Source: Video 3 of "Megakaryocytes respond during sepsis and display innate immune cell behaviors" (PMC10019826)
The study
The authors examine megakaryocytes, the platelet precursors, in sepsis patients, and use cultured cells to ask whether they have immune functions. Here the cells are Meg-01, a human megakaryoblastic leukemia line.

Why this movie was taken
It belongs to the microfluidic chemotaxis assay. The main channel with the cells is at the bottom; a comb of narrow side channels and one connecting channel lead to a circular well (about 200 µm across) primed with zymosan particles. Whether LPS was also added to this well is unsure. The main channel was washed so that a gradient could form. Transmitted light shows cells and device; blue is Hoechst (nuclei), red is zymosan. One red particle lies in the comb at the start. One frame every 10 min; the printed clock runs 00:00 to 18:00 (hours:minutes), although the legend says 8 hours. No scale bar.

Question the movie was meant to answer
How do the cells behave over time in this device, and what, if anything, happens between cells and zymosan particles?

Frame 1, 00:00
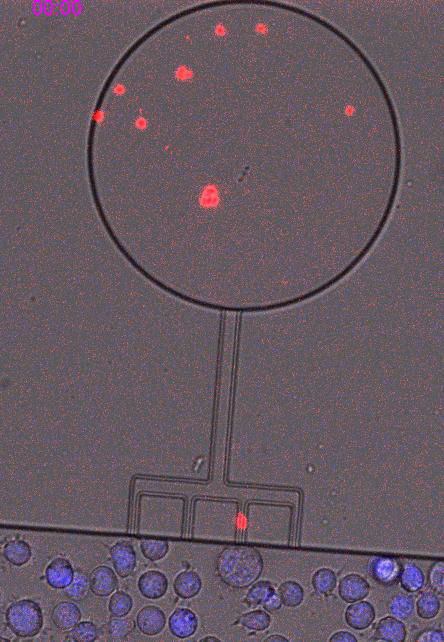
Meg-01 cells, a leukemic line resembling immature platelet precursors, are confined to the main channel, with zymosan out of reach in the well. Megakaryocytes normally enlarge by replicating DNA without dividing, then extend processes that shed platelets. The assay asks whether such cells also act like phagocytes: sensing a distant microbial target, crawling to it and engulfing it. Zymosan is yeast cell wall, rich in β-glucan and mannan; in professional phagocytes it engages dectin-1, TLR2 and, if opsonized, complement receptors. Material released from the well, possibly including LPS, could diffuse down the connecting channel and form a gradient, but none is visible here.

At the start, most cells are round and unpolarized, with a few short protrusions or blebs. Scaled to the well, they are mostly 15–20 µm across, and one near 30 µm is perhaps polyploid. The side channels look only about 5 µm wide, so entry would require a cell to deform its body and large nucleus. One cell with intense Hoechst signal may have condensed chromatin and be dying. The well holds scattered zymosan and a central clump, but no cells. The stray particle sits in a side channel just beyond the largest cell, so a first contact could occur without long-range migration.

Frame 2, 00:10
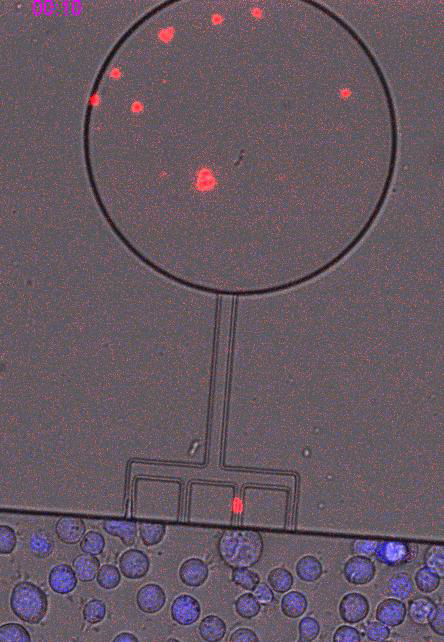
The Meg-01 cells are shuffling rather than migrating. Once the whole-field shift is discounted, many have moved only a few micrometres, in differing directions, and most stay round with no obvious front and rear. Uniform flow would carry them the same way, so this probably reflects loose adhesion with local jostling or weak crawling, not yet chemotaxis.

One cell now lies flattened and irregular against the wall by the outermost comb channel on the left, possibly pushing a small protrusion into its mouth, but its nucleus remains outside. The largest cell still abuts the wall beside the stray zymosan, which has not moved, so no capture is evident.

In the well, one zymosan clump has shifted by roughly 15–20 µm while most others kept their places. With no cell there, it must have drifted passively, so particle movement alone is not evidence of uptake. The intensely Hoechst-stained cell remains bright and now has a ragged, dark edge, strengthening the suspicion that it is dying.

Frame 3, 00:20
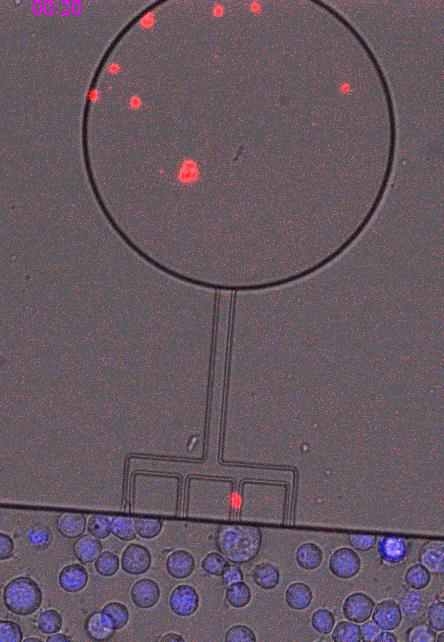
The Meg-01 cells are still shuffling without a shared heading. After allowing for the stage shift, neighbours have moved by up to roughly 10 µm in different directions, and none has entered a side channel. The cell flattened at the left comb opening now looks rounder, with its nucleus still in the main channel. Its earlier shape may therefore have been a brief protrusion or crowding between neighbours, rather than commitment to entry. The largest cell stays beside the stray zymosan, which has not moved, so contact and capture remain unproven.

In the cell-free well, the two largest zymosan clumps have both drifted about 10–12 µm in broadly the same direction, while smaller particles held their places. This probably reflects slow residual flow carrying loosely attached clumps, which could also disturb any diffusive gradient. The intensely Hoechst-stained cell now looks rounder and less ragged, but its compact, bright nucleus still fits dying. A second cell at the far left also shows a small, bright nucleus in a faint outline, possibly another dying cell.

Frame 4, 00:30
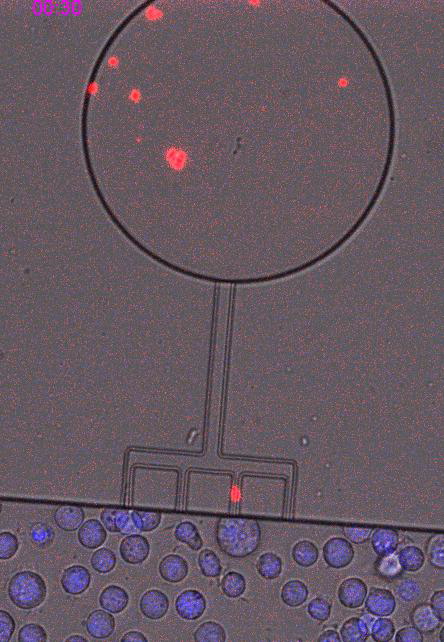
Some Meg-01 cells now look polarized, the first hint of active crawling beyond jostling. A loose group in the middle of the channel has spread apart. One member, now near the second comb opening, is pear-shaped with a narrow end pointing back toward the group, and its neighbour is elongated. If the pear-shaped cell came from that group, it travelled about 20 µm in 10 min with its tail trailing, which would suit actomyosin-driven amoeboid movement. The 10-min gap leaves its identity uncertain, and one cell heading toward the comb does not show chemotaxis.

At the left opening, three cells now crowd and overlap, but none has entered. The largest cell and the stray zymosan remain in place, with no capture.

The intensely Hoechst-stained cell can no longer be followed securely: a pale, refractile body now lies beside a moderately stained cell, perhaps the dying cell displaced. In the cell-free well, the central zymosan clump has turned and drifted about 9 µm, again passively.

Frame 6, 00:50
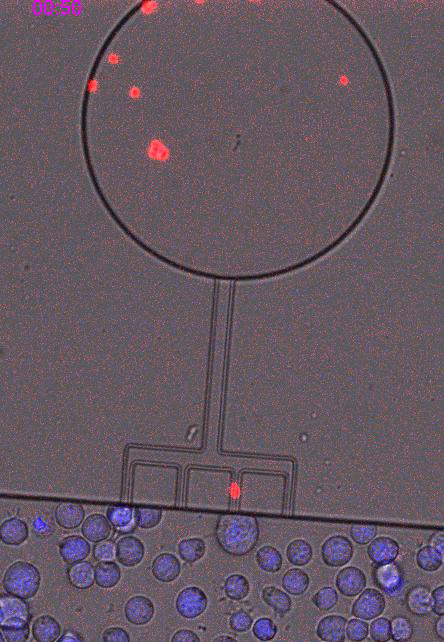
The Meg-01 cells are still probing and changing shape without progress toward the well. The pear-shaped cell near the second comb opening drew in its tail, rounded up and now lies about 10 µm farther from the wall, so its approach was probably a brief, undirected excursion. Others polarized in turn: at 00:40 a cell deeper in the channel had a long narrow tail, and now one nearby is irregular and another pointed, though I cannot tell which, if either, is the same cell. Such short-lived polarity suggests an active cortex without a stable front.

The cells at the left opening now overlap more, but no nucleus has entered. The largest cell and stray zymosan have not come together.

At the far left, the suspected dying cell has lost its faint round outline, leaving an irregular, intensely Hoechst-stained remnant. This strengthens the case for death, probably with membrane breakdown. In the cell-free well, the central clump drifted another 12 µm or so while turning, again without any cell.

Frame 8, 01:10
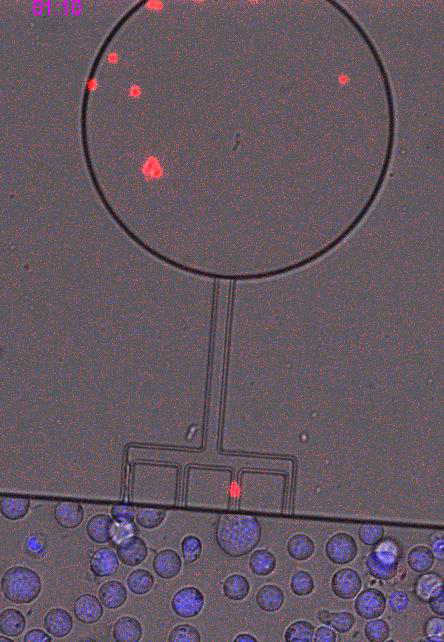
A Meg-01 cell is now pushing into the comb, the first convincing channel entry by part of a cell. The cell at the left opening has tapered into the mouth, and a thin process of about 25 µm runs up that channel toward its bend. Little of it was evident at 01:00, so it extended mostly within 10 min. The bulk of the nucleus remains outside, with only faint Hoechst signal at the mouth. Actin-driven protrusion or pressure-driven blebbing could produce this, with the nucleus probably limiting further entry; a proplatelet-like extension or passive suction is also possible. One cell at one opening cannot establish chemotaxis.

The pale, refractile neighbour that overlapped it now lies behind it. The stray zymosan and largest cell remain in place, without capture.

In the well, the central clump moved about 12 µm, then nearly stopped, while the upper clump moved away and partly back. This weakens my earlier idea of steady residual flow.

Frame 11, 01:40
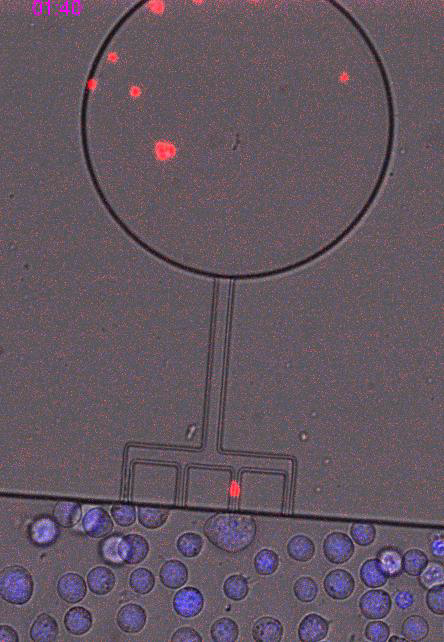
The Meg-01 cell at the left opening has abandoned its entry: the thin process seen at 01:10 is gone by 01:20, and the cell has stayed rounded at the mouth with its nucleus outside. Such quick loss suits a protrusion that was pulled back by cortical tension, perhaps because it found too little adhesion or the nucleus could not follow, although brief suction would also fit.

The largest cell is now deforming. It has spread to about 33 µm along the wall and shifted a few micrometres to one side, so its cortex is active, but it sends nothing visible toward the stray zymosan, which remains in place.

The pale refractile cell was wedge-shaped among neighbours and rounded as they separated, and others now look similar where cells overlap. I should correct my guess that it was the displaced dying cell: it is more likely a cell lifted above focus. The Hoechst-bright remnant at the far left is no longer there, probably displaced. The central zymosan clump drifted sideways, then changed direction, with no cell in the well.

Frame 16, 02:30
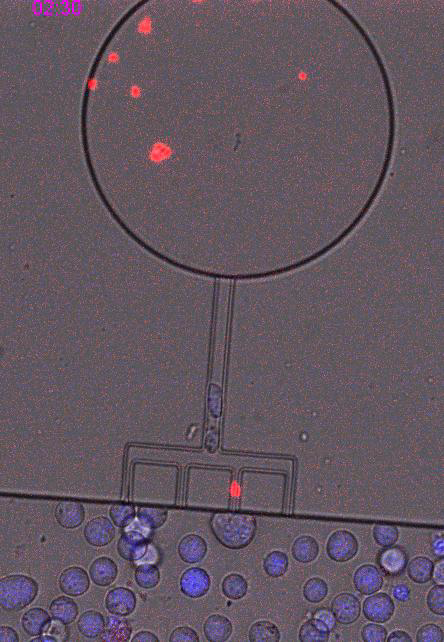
A Meg-01 cell has now apparently passed through the comb, nucleus included, the first full entry in this movie. A small cell facing the second opening was pointed at 01:50, and by 02:20 lay bent and elongated at the mouth. At 02:30 it is missing there, and Hoechst-stained material fills the lower connecting channel. If this is the same cell, it covered roughly 90 µm in 10 min, almost as fast as a crawling neutrophil. Confined amoeboid migration could achieve that, but a suction pulse remains possible; the stationary stray zymosan may simply be stuck.

The front body, about 23 µm long, carries most of the Hoechst; a granular piece trails behind, either a stretched rear, a fragment or a second cell. So the nucleus is not an absolute barrier, and polarity can end in travel, though one passage does not prove chemotaxis.

The largest cell has rounded up again beside the stray zymosan, without capture. Zymosan in the cell-free well still drifts passively. Diffuse zymosan-channel signal over cells deep in the main channel is too blurred to call uptake.

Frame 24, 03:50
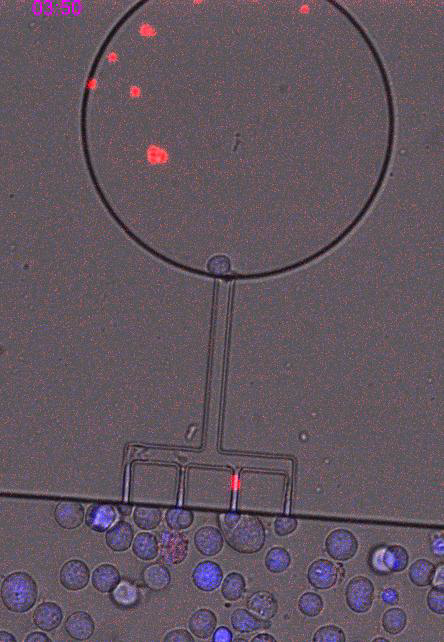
A Meg-01 cell has now reached the zymosan well. The cell and its granular rear merged into one body by 02:40, so the trailing piece was probably its stretched tail. It advanced about 40 µm in that first 10 min, then slowed, emerged around 03:20 and rounded up at the entrance. Pausing there, some 80 µm from the central clump, it shows that Meg-01 can cross, not yet that it hunts zymosan.

Cells then sent thin processes into the comb in quick succession: up the left channel by 03:30, up the second by 03:40 with a start in the fourth, and into all four by 03:50, while the cell bodies stayed outside. Starting within 10 min of the first cell's exit, this stagger over about 20 min suggests a shared cue. Perhaps the first cell had plugged the connecting channel, and its exit restored the gradient or a suction flow. Actin protrusion, proplatelet-like extension and aspiration all remain possible.

The stray zymosan has shifted about 5 µm wellward as a process reached it: probable first contact, not uptake. A granular cell carrying speckled zymosan-channel signal also neared the comb; with no ingestion seen, autofluorescence or dying remains possible.

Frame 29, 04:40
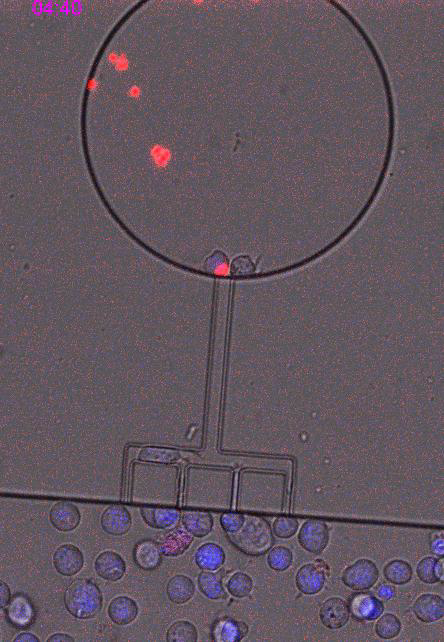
A Meg-01 cell has captured the stray zymosan and carried it into the well, the first probable phagocytosis here. A small cell beside the largest one squeezed through the third comb channel. By 04:10 its front extended past the particle, so it was no longer just pushing it. Cell and zymosan then travelled together at about 5 µm/min, the particle toward the rear, before the cell slowed and rounded up at the entrance by 04:40. This suits receptor binding and actin-driven engulfment, but zymosan stuck to the surface would look similar. The largest cell never entered.

The earlier arrival moved aside and put out thin processes. Meanwhile, a third cell drew its body through the left channel and crept along the cross-arm behind a thin extension. Its slow pace makes one strong suction pulse less likely, though unequal channel resistance could matter. For these two cells the comb processes led whole-cell migration, weakening the proplatelet reading. Another process has since filled the third channel, so recruitment continues; in the well, two zymosan bodies met without any cell.

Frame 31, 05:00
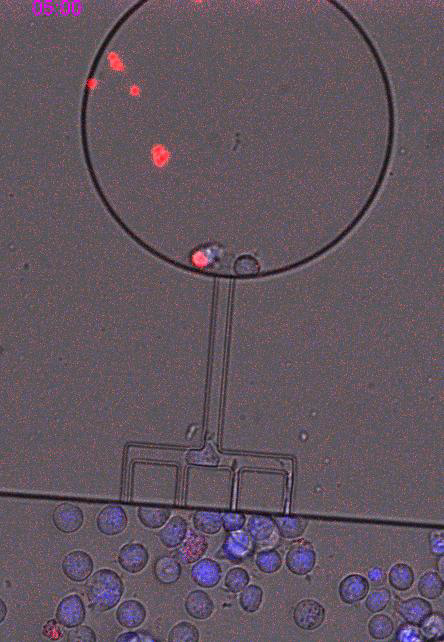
The Meg-01 cell that captured zymosan now handles it as cargo, strengthening the case for engulfment. Cell and particle crept about 12 µm along the well wall together by 04:50. By 05:00 the cell had stretched, with its outline apparently closing around the particle at one end and the nucleus at the other. Free zymosan barely moved, so the cell probably drove this by reorganizing its cortex and cytoplasm. A particle held tightly on the surface is still not excluded. The earlier arrival drew in its processes and rounded up, without zymosan.

The third cell moved only a few micrometres at first, then covered about 25 µm to the junction, where a pointed front now enters the connecting channel. Turning wellward fits guidance, though channel shape or flow could also steer it. Processes in the third and fourth channels now reach the cross-arm, their bodies still outside. The largest cell is obscured by neighbours.

Another speckled cell appeared deep in the main channel, away from visible zymosan, favouring autofluorescence or dying over uptake.

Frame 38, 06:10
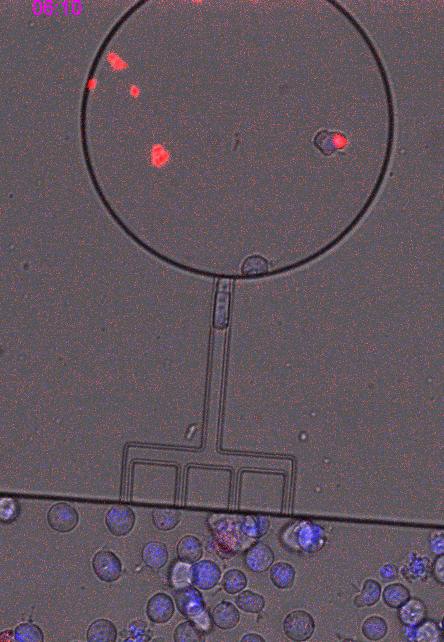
The Meg-01 cell carrying zymosan is now migrating without channel walls to confine it, and its particle looks engulfed. From 05:10 it crossed to the side of the well opposite the zymosan, covering more than 50 µm in the fastest 10 min (about 5 µm/min), and by 06:10 had turned back about 28 µm inward. Free zymosan stayed put, arguing against flow. In transmitted light the cell's edge runs unbroken around the particle in most frames, and by 06:10 the particle fills one lobe of a smooth, two-lobed outline. That is how wrapping by membrane should look, in a phagosome or a deep cup; without a view in depth, a particle lying above or below the cell is not excluded. The particle mostly trails, as cargo might be held at a polarized rear. The route led away from the zymosan clumps: roaming, not evident hunting. The earlier arrival remained at the entrance, still empty.

The third cell entered the connecting channel by 05:10, then slowed to about 1 µm/min behind a pale, thin front that now reaches the well. Meanwhile, the other comb processes retracted and their channels look empty. This fits my suggestion that a cell plugging the shared channel weakens the gradient or flow.

In the main channel, ragged Hoechst-positive clusters have appeared, probably apoptotic fragments.

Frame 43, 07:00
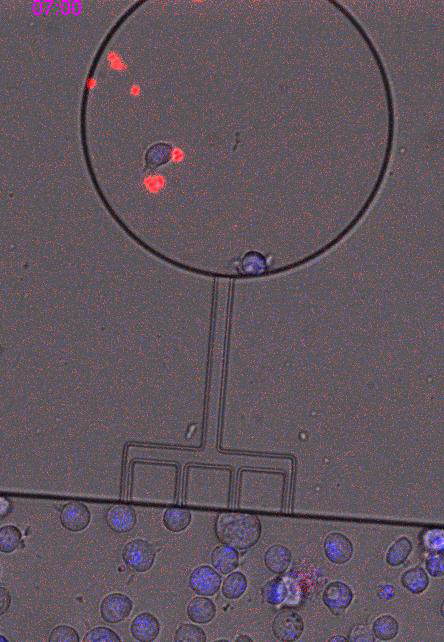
The Meg-01 cell has let its zymosan back out, ending what looked like engulfment. The particle still lay inside the cell outline at 06:20, but by 06:30 it protruded beyond it, held against the surface, and by 07:00 it sat clear of the cell edge at the rear. A rounded body about 5–7 µm wide, perhaps a bleb or shed cytoplasm, lay beside it at 06:30 and 06:40 and was gone by 06:50. The cell stayed intact and mobile. A phagosome may have opened, as when macrophages occasionally expel live Candida without lysis (PMC3430864), or a cup that never sealed may have reopened; simple overlap giving way to side-on tethering is also possible.

Meanwhile it crossed about 110 µm to the central clump, mostly at 2–3 µm/min. The clump stayed still until 06:50, then moved about 18 µm as the cell took its place, while other zymosan barely moved. The cell therefore probably pushed it, and now points a process toward it. Short-range sensing is plausible, but one encounter could be chance.

The third cell entered the well by 06:40 and now probably overlaps the earlier arrival, both without zymosan. A process in the second comb channel was gone by 07:00, so clearing the shared channel brought no sustained entry, weakening the plug idea. The largest cell remains at the wall; the speckled material drifted away from it, so that overlap was not uptake.

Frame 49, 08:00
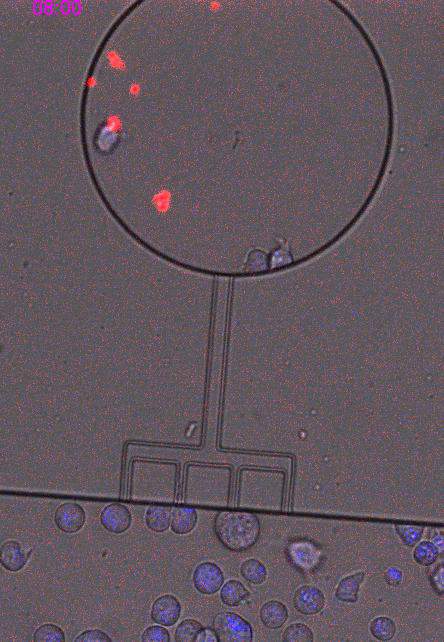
The Meg-01 cell carrying zymosan has left the clump without taking it, which weakens my case for target seeking. By 07:10 it had moved about 30 µm past the clump, and its trailing particle touched the clump. The two separated by 07:20, so neither contact led to lasting capture. The cell then reached the wall and travelled along it at about 2 µm/min until 07:50, before edging inward.

Its particle swung from the rear to the leading end and now overlaps the rounded, refractile cell body. Zymosan bound to a mobile cortex could be carried round this way. The overlap could also be late uptake, or a particle lying above or below the cell.

The two cells at the entrance have separated, confirming the suspected overlap. One has put out processes into the well, but both remain without zymosan. A process reappeared in the second comb channel at 07:30 and 07:50, then withdrew: the cells still probe, but none entered.

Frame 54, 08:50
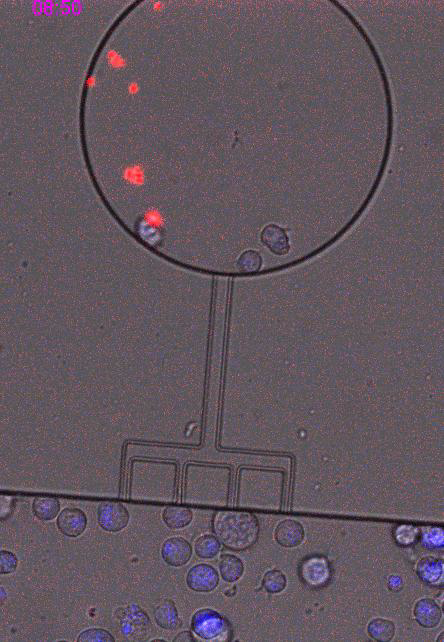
The Meg-01 cell carrying zymosan has returned to the large clump and again left without it. After turning inward from the wall, it polarized by 08:20 into a teardrop that migrated at up to 2–3 µm/min, with its particle held outside the cell at the tapered rear. That makes surface tethering more likely than the late uptake I considered at 08:00. At 08:30 the carried particle and the clump touched. By 08:40 they had separated, the cell had gone on to the wall and the clump lay about 20 µm back, probably displaced in passing. Drift may contribute, as a free particle elsewhere also moved. A second visit suits short-range attraction, but a roaming cell could meet the clump by chance; firm adhesion seems to be what fails.

One entrance cell rounded up, put out protrusions at 08:30, then left the wall by about 13 µm, still without zymosan. No main-channel cell entered the comb, so recruitment remains stalled.

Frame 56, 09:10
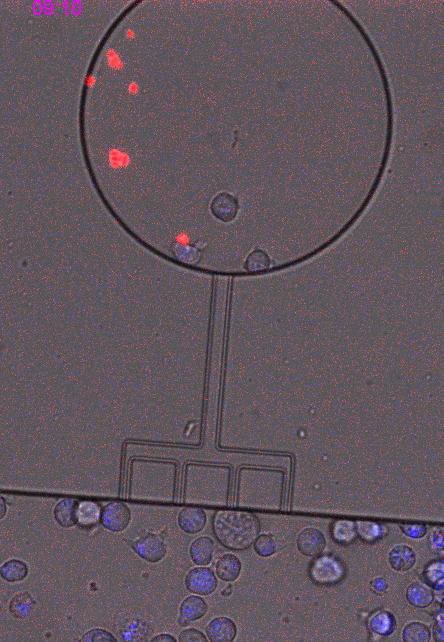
The Meg-01 cell carrying zymosan is moving away from the other particles, further weakening target seeking. It crept about 27 µm along the well wall toward the entrance, slightly above 1 µm/min, and put out a small bleb or process ahead. Its particle stayed on the flank facing the well, outside the main cell outline, as a surface-bound particle would.

The entrance cell that had left the wall is now migrating freely. It covered about 40 µm at roughly 2 µm/min, showing a pointed protrusion at 09:00 before rounding up. This inward route brought it closer to the large clump, but it remains some 75 µm away, so guidance is unproven. Its former neighbour stayed near the entrance.

The large clump drifted about 14 µm without cell contact, while another particle moved about 26 µm in a different direction. I should therefore weaken my claim that the passing cell displaced the clump. Some main-channel cells extend thin processes, but none has entered the comb.

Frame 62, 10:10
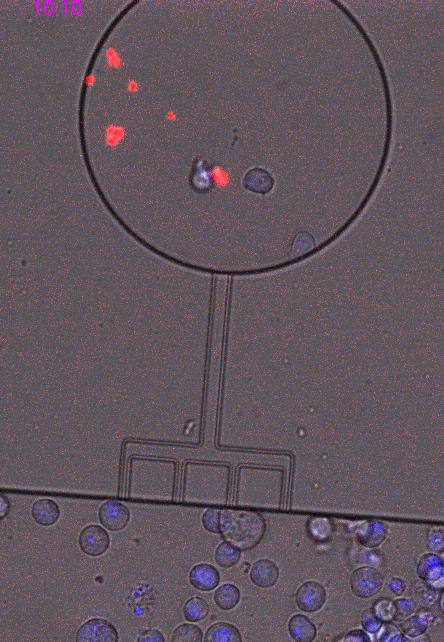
The three Meg-01 cells in the well have met without passing on the zymosan, so cell contact alone does not trigger capture or transfer. The carrier crept along the wall and overlapped the entrance cell by 09:30. At 09:40 all three crowded together, with the particle wedged between the carrier and the inward-migrating cell. By 09:50 they had separated, and the particle remained against the carrier, outside its main outline. Keeping its cargo through this jostling supports firm surface tethering, probably receptor-mediated, rather than completed phagocytosis.

The carrier then moved about 43 µm toward the well centre in 10 min, its fastest recent step, before changing direction; it now looks refractile, perhaps partly lifted from the surface. The second cell met the pair again at 10:00, then parted by 10:10. Mutual attraction is possible, but so is chance. The former entrance cell crept along the wall away from the zymosan, which argues against a shared heading.

A small free particle drifted about 60 µm without cell contact. No main-channel cell entered the comb.

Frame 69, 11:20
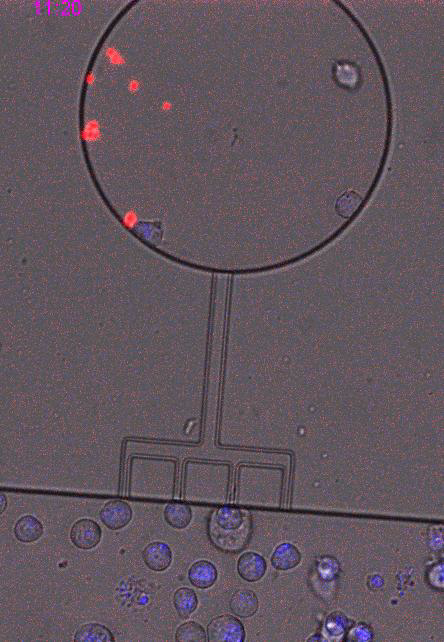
The zymosan-carrying Meg-01 cell has gone back to the large clump and again come away without it, so the repeated failure looks like one of capture rather than access. The carrier moved about 37 µm to the entrance, paused while its particle swung to the wall side, then headed inward at roughly 4 µm/min by 10:40, tapering toward the trailing particle. That narrow link fits a tether at a contractile rear. At 11:00 its particle touched the clump, but by 11:10 they had parted and the cell was creeping along the wall toward the entrance. Another return permits local attraction, but roaming in a closed well would also bring revisits.

The other two cells, still empty, moved away from the zymosan; one covered about 120 µm along the opposite side, which argues against a shared attractant.

In the main channel, a small nucleated cell now lies within the largest cell's outline. Megakaryocytes elsewhere can internalize cells (emperipolesis), but simple overlap is likelier. No nucleus has entered the comb.

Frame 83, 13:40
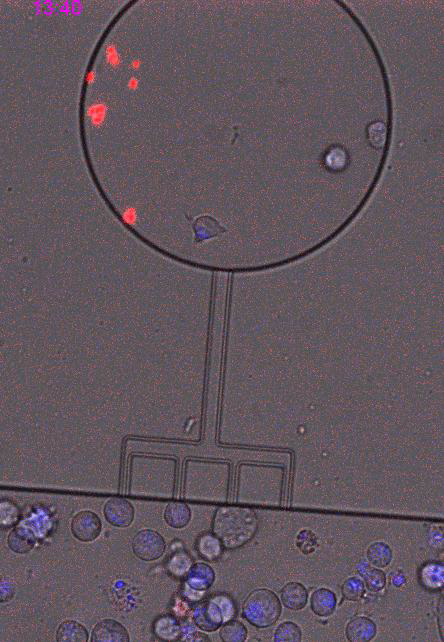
The carrier Meg-01 cell has let go of its zymosan, ending about five hours of surface tethering since the particle came back out at 06:30. The two still touched at 11:20, but by 11:30 the cell was clear of the particle, and by 11:40 it was moving inward while the particle stayed at the wall, where it remains. Weak receptor binding broken by cell traction, or by the particle sticking to the wall, would explain this. Because the particle was already outside, this release says nothing about whether it had been engulfed earlier.

Unloaded, the cell travelled about 80 µm at nearly 3 µm/min to the main zymosan group, where it met the largest clump at 12:00 and a small particle at 12:10 and 12:20, rounded up, and left empty. At 13:10 it overlapped its dropped particle, yet by 13:20 it lay beside it, and again left without it, now angular with thin processes. It moves well but fails to hold targets. The other two cells stayed on the far side, also empty.

The small cell over the largest one sent a process up the third channel by 11:30 and pushed Hoechst-positive material into its mouth from 11:40 to 12:00. It had withdrawn by 12:20 and later separated, supporting overlap over emperipolesis. Another ragged, Hoechst-bright cluster suggests continuing cell death.

